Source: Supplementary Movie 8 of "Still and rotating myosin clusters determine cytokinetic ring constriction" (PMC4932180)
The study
The authors place dividing mammalian cells and fission yeast upright in micro-cavities, so that the whole cytokinetic ring lies in one focal plane, and film how myosin and actin are organised and move in it. They combine this with drugs, mutants, laser cutting and a physical model.

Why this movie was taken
It shows one ring of a living fission yeast cell (Schizosaccharomyces pombe) at 27 °C, used to consider the mechanical state of the ring. Neither a drug nor a laser cut is mentioned for this movie. There is a single greyscale panel, labelled Myosin: the signal is Rlc1-mCherry, a myosin light chain, so brighter means more myosin. The ring is seen face on. An arrowhead in some frames marks the portion the authors point to. The printed clock (mm:ss) runs from 00:00 to 04:20 over 66 frames, so about 4 s per frame if evenly spaced. Scale bar 2 µm.

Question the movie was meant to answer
How do the shape and continuity of the ring behave over time, at the marked portion and elsewhere, and what does this suggest about tension in the ring?

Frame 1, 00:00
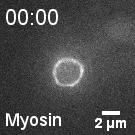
The fission yeast cell has built a contractile ring at its division site, and we look down the cell's long axis so that the whole ring lies in one plane. Rlc1-mCherry reports the light chain carried by the type II myosins Myo2 and Myp2. From other work, these motors pull on formin-nucleated actin filaments, crosslinked by proteins such as α-actinin and anchored to the plasma membrane. The resulting tension draws the membrane inward, while septum synthases build new wall behind it and work against turgor pressure, so that wall growth largely sets the pace of closure [PMC7710916].

A closed loop under tension, held evenly along its length, should stay smooth and round. The movie probes this: a segment that loses its anchorage or its continuity should straighten, bulge or recoil according to the local force.

At present, myosin forms a closed, nearly circular band about 3.0 µm across at its middle, with no clear gap. That is less than a typical cell width of 3.5–4 µm, so the ring is probably assembled and early in constriction, though the cell outline is not visible. Myosin is uneven along the band: it is denser at a faint corner and thin, at about half the typical level, in a stretch on the far side. Rough circularity fits fairly balanced tension, but cannot prove it, since the wall also imposes a circle.

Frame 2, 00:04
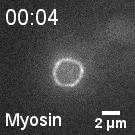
The ring holds its size and shape over these 4 s: myosin still forms a closed band about 3.0 µm across, with no gap and no segment leaving the circle. That is what slow closure predicts. In other work, wild-type fission yeast rings lose only about 0.1 µm of diameter per minute, so constriction over one frame would be under 10 nm, far below what this image can resolve.

The densest myosin patch, at the faint corner, stays in place, so it is probably a real local concentration of motors or a slight bend in the ring. The weaker patches elsewhere look rearranged, but by no more than frame-to-frame noise, so they cannot yet be read as myosin movement or exchange. The unchanged outline suggests that inward pull and the resistance of anchorage and wall are near balance all around, without revealing how large the tension is.

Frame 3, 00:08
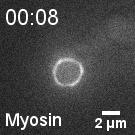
The ring is still holding: myosin forms one closed, nearly round band about 3.0 µm across, with no segment newly straightening, bulging or leaving the circle. Inward pull and the resistance of the membrane anchors and wall therefore still look balanced all around, and any closure over these 4 s is too small to resolve.

The corner looks a little softer to the eye, but it still holds about 1.4 times the ring's typical myosin, as in the two earlier frames. That supports a real local concentration of motors there, at a slight bend in the ring, with noise changing only how sharp it appears. Ring myosin in fission yeast is known to exchange within about a minute [PMC7710916], so a patch that stays put over 8 s need not be made of fixed molecules. Myosin looks slightly thinner just beside that corner, yet the band stays continuous, so this is not evidence of a break.

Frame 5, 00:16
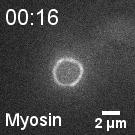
The ring stays closed and about 3.0 µm across over these 8 s, and its outline does not measurably change. It is not a perfect circle, however. The bend at the myosin-rich corner persists, and the arcs on both sides of it are flatter than a circle, by about 0.1 µm on one side and a little less on the other. Small differences in how straight these arcs look at 00:12 and 00:16 are within frame-to-frame noise, so this is the shape the ring has had from the start.

A contractile bundle under tension becomes straighter between points where it is held, so firmer anchorage at the corner and weaker anchorage beside it could produce this shape. The flattening is near the resolution limit, and a locally uneven septum edge would look the same. It is therefore a hint of tension, not proof.

Myosin still runs through both flatter arcs without a gap. Its patches change no more than noise allows, so no motor movement or loss can be claimed.

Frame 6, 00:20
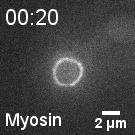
The ring is still holding its size, about 3.0 µm across, and myosin still forms a closed band, so pull and resistance remain close to balance over these 4 s. At the pace known for wild-type rings, closure would be far too small to see here.

The bend looks blunter than at 00:16, with myosin spread along the arc to one side of it, while the arc on its other side still looks fairly straight. The bend itself has not moved: that part of the ring still lies outside the best circle and still holds extra myosin, so the blunter look is noise. Uneven anchorage under tension could hold this shape, but so could a slightly uneven septum edge.

Myosin is thin in a short stretch beyond the far end of that straight arc, at roughly half the ring's typical level, and it has been thin there since the first frame. It remains continuous and the outline there does not shift. This is probably just fewer motors locally, and nothing recoils or detaches to suggest a break.

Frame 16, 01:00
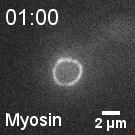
The ring is slowly constricting while staying closed: over the past minute its myosin band has narrowed from about 3.0 to 2.9 µm across. That is a loss of just under 0.1 µm per minute, the pace expected when wall growth limits closure.

Its shape has hardly changed. The arc beside the corner looks flat in this frame, with a blunt shoulder at each end, but it still bows outward by about 0.14 µm above its chord, against 0.15 µm on average in the earlier frames and about 0.26 µm for a true circle. The flatter arc is therefore a standing feature of this ring, and no new straightening has occurred yet. Firmer membrane attachment at the shoulders than between them would give a tensed bundle this form, and an uneven septum edge would look the same.

Myosin runs unbroken through that arc, at close to the ring's typical level, so nothing here suggests that the ring has snapped; a broken end should recoil and open a gap.

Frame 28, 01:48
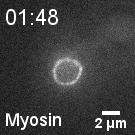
The ring has a weakening spot within its flat arc. From 01:08 the arc beside the corner straightens further, its height above its chord falling from about 0.14 to 0.06–0.08 µm for much of the time to 01:32, and myosin at one spot in it thins to about three quarters of the ring's typical level. At 01:36 that spot drops to about half, within one 4 s frame, and to 01:44 it looks like a notch with a patch of myosin slightly inside the circle. By 01:48 the arc is as bowed as at the start and myosin crosses it without a clear gap, but the spot stays thin, so the shape has recovered and the myosin has not.

A tensed bundle partly losing its membrane hold would shorten toward the chord in this way. A strand may then have parted or shed motors at 01:36, leaving the myosin that is still anchored on the circle. Reattachment or new recruitment is also possible. The quick return makes uneven septum growth a weaker explanation, because wall would not reshape in seconds. All this is near the resolution limit, so detachment is probable rather than shown.

The rest of the ring does not recoil and keeps narrowing, to about 2.8 µm across, so the remaining anchorage appears to carry the load.

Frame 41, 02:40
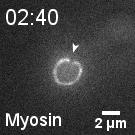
The ring has opened: myosin is now interrupted at the marked portion, at the same spot that thinned and notched at 01:36. In the frames leading up to it, the flat arc sags inward of its own chord at 02:00–02:04. Between 02:08 and 02:12 myosin at the spot falls from about half to under a third of the ring's typical level, and it stays low, so this is not flicker. The gap is about 0.4–0.5 µm at once and barely widens over the next half minute, so any recoil was finished within about one 4 s frame or was too small to see.

Its two ends no longer line up. One stays near the circle and has gained myosin since 02:12, while the other sits slightly inside it. This suggests that a tensed bundle parted or lost motors locally. At first the extra myosin beside the gap is no more than the gap lost, so shortening of the parted ends could supply it.

The rest of the ring remains roughly round and about 2.8 µm across, and closure goes on. Membrane anchorage along the ring therefore probably carries the load, so tension is held locally rather than lost everywhere. A thin actin bridge without myosin could also span the gap unseen.

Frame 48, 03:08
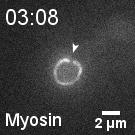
The ring is carrying a stable interruption: 28 s on, myosin is still missing from a short stretch at the marked portion, yet the ring has neither unravelled nor collapsed. The gap is about 0.4 µm, no wider than at 02:40. At moments such as 02:56 it is partly filled by faint signal, but it is clear again now, so lasting repair is not shown.

The end on the circle stays the denser one, at about twice the ring's typical myosin. The inner end brightened for a while around 02:44–03:04 and is now back near its 02:40 level. The dense end now holds more extra myosin than the gap lost, so compaction of the parted ends can no longer explain all of it; new recruitment or inflow along the ring is probable. On the far side, myosin has thinned to about half along one stretch while the neighbouring thin stretch has filled, with little change of outline. Motors are thus redistributing around the whole ring, and thin myosin alone does not deform it.

In other work, even laser-cut wild-type rings recoil only about half a micrometre per end before stopping and healing [PMC10047812]. Arrested ends and a roughly round ring, now about 2.7 µm across, therefore fit tension held locally by elastic ring material and membrane anchors. Actin without myosin bridging the gap remains an alternative this label cannot exclude.

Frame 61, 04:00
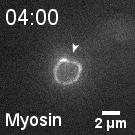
The ring appears to be mending its interruption: by 04:00 weak myosin spans the marked portion. A narrow gap was still visible at 03:40, faint signal bridged it on and off from 03:44, and a trace of the gap returned at 03:56, so the repair is recent and may not last.

The new link runs almost straight, up to about 0.2 µm inside the circle, beside an end that now carries more than twice the ring's typical myosin. A straight path is what a tensed bundle would take between two anchored points, probably as new actin and myosin join across the gap. Alternatively, a thin actin strand spanned it all along and has now gained motors, which would make the 02:12 opening a local loss of myosin rather than a true break. The dense end now holds over twice as much extra myosin as the gap is missing, so it must be drawing motors from the cytoplasm or from elsewhere in the ring.

The ring as a whole has narrowed to about 2.7 µm across and has not recoiled. That again favours tension held locally by membrane anchors, letting the ring regain a link without losing its overall shape or pausing its closure.

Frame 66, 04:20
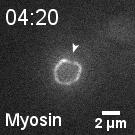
The ring keeps only a thin link across its interruption. After its best level at 04:00, myosin at the marked portion fades step by step to about half the ring's typical amount by 04:12–04:20. It is then spread fairly evenly, so the link looks continuous, and it is no thinner than the weakest stretch elsewhere in the ring. Continuity is therefore mostly regained, but repair is not complete. Probably new actin and myosin are joining the two ends, or motors are loading onto a thin actin strand that was already there. The dense end beside it persists.

The ring has meanwhile constricted to about 2.65 µm across, from 3.0 µm at the start, at a nearly constant 0.08 µm per minute before and after the opening. Over four minutes, then, the ring has straightened, opened and partly rejoined locally without collapsing or slowing much. The arc at the marked portion now runs almost straight over about 1.5 µm.

That straight, inward path fits a bundle under tension, while the limited retraction suggests that membrane anchors hold that tension locally and the wall supports the shape. Myosin alone cannot show whether actin ever parted, and without a cut the size of the tension remains unmeasured.

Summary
The fission yeast ring pulls through Myo2 and Myp2 acting on actin filaments. Membrane anchors transmit this pull, and septum growth largely sets the pace of closure, as known from other work [PMC7710916]. Rlc1-mCherry shows only the myosin here.

From 00:00 to 01:04 the ring was closed, about 3.0 µm across, with a lasting corner and a flatter arc beside it. From 01:08 that arc straightened further and myosin thinned at one spot in it. The spot notched at 01:36–01:44; the arc bowed out again by 01:48, but the spot stayed thin. The arc sagged inward at 02:00–02:04, and by 02:12 myosin was interrupted at this same, marked spot. The gap measured about 0.4–0.5 µm from the start and did not widen. Weak myosin bridged it on and off from 03:44, best at 04:00, and a faint link remained at 04:20 along a nearly straight, inward path.

The ring meanwhile shrank steadily to about 2.65 µm. Closure ran at 0.09 µm per minute up to the opening and 0.08 after it, so the local defect hardly slowed it. An unbroken ring in the same study closes at about 0.07 µm per minute.

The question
Largely answered for shape and continuity, only partly for tension. The marked portion straightens inward, then loses and partly regains myosin, while the rest of the ring stays roughly round, though slightly faceted by the end. A bundle that takes a straighter path when its hold weakens is what tension predicts; 01:08–01:32, 02:00–02:04 and the final frames show this best. The stable gap, without large-scale retraction, suggests that anchors hold tension locally. Laser-cut wild-type rings likewise recoil by only about half a micrometre per end and then heal [PMC10047812]. Steady closure across the opening says little about ring tension, since wall growth could set it. No fast recoil was seen at 4 s sampling. The size of the tension is not measured, and a gap in myosin need not be a gap in actin.

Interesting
1. Myosin builds up at one end of the gap, from 02:12 to about twice the ring's typical level. Early on the excess is no more than the gap lost, as if a parted end had shortened. By 04:00 it is over twice that amount, so recruitment or inflow must add to it. The enrichment is fairly certain, its source is not. Photobleaching that end, or imaging actin alongside myosin, would separate the two.

2. The gap opens at the very spot, within the straightened arc, where myosin had thinned about a minute earlier. Straightening and thinning thus precede loss of continuity, fairly certainly in this one ring. That weak anchorage is the cause is a guess. Thin myosin alone is not enough: a stretch on the far side held equally little from the first frame and never opened or dented. Imaging a membrane-anchor protein with Rlc1 in many rings would test whether anchor loss comes first, and anchor mutants should show more such events.

3. Weak myosin returned to the gap only after about a minute and a half, in several unsteady attempts. That is somewhat slower than the 30–60 s turnover reported for Myo2, formin and actin in the ring [PMC7710916]. The return is fairly certain, active repair a guess. Imaging actin and the formin Cdc12 at the gap, or lowering actin polymerisation with low-dose latrunculin, would show whether new filaments are needed.

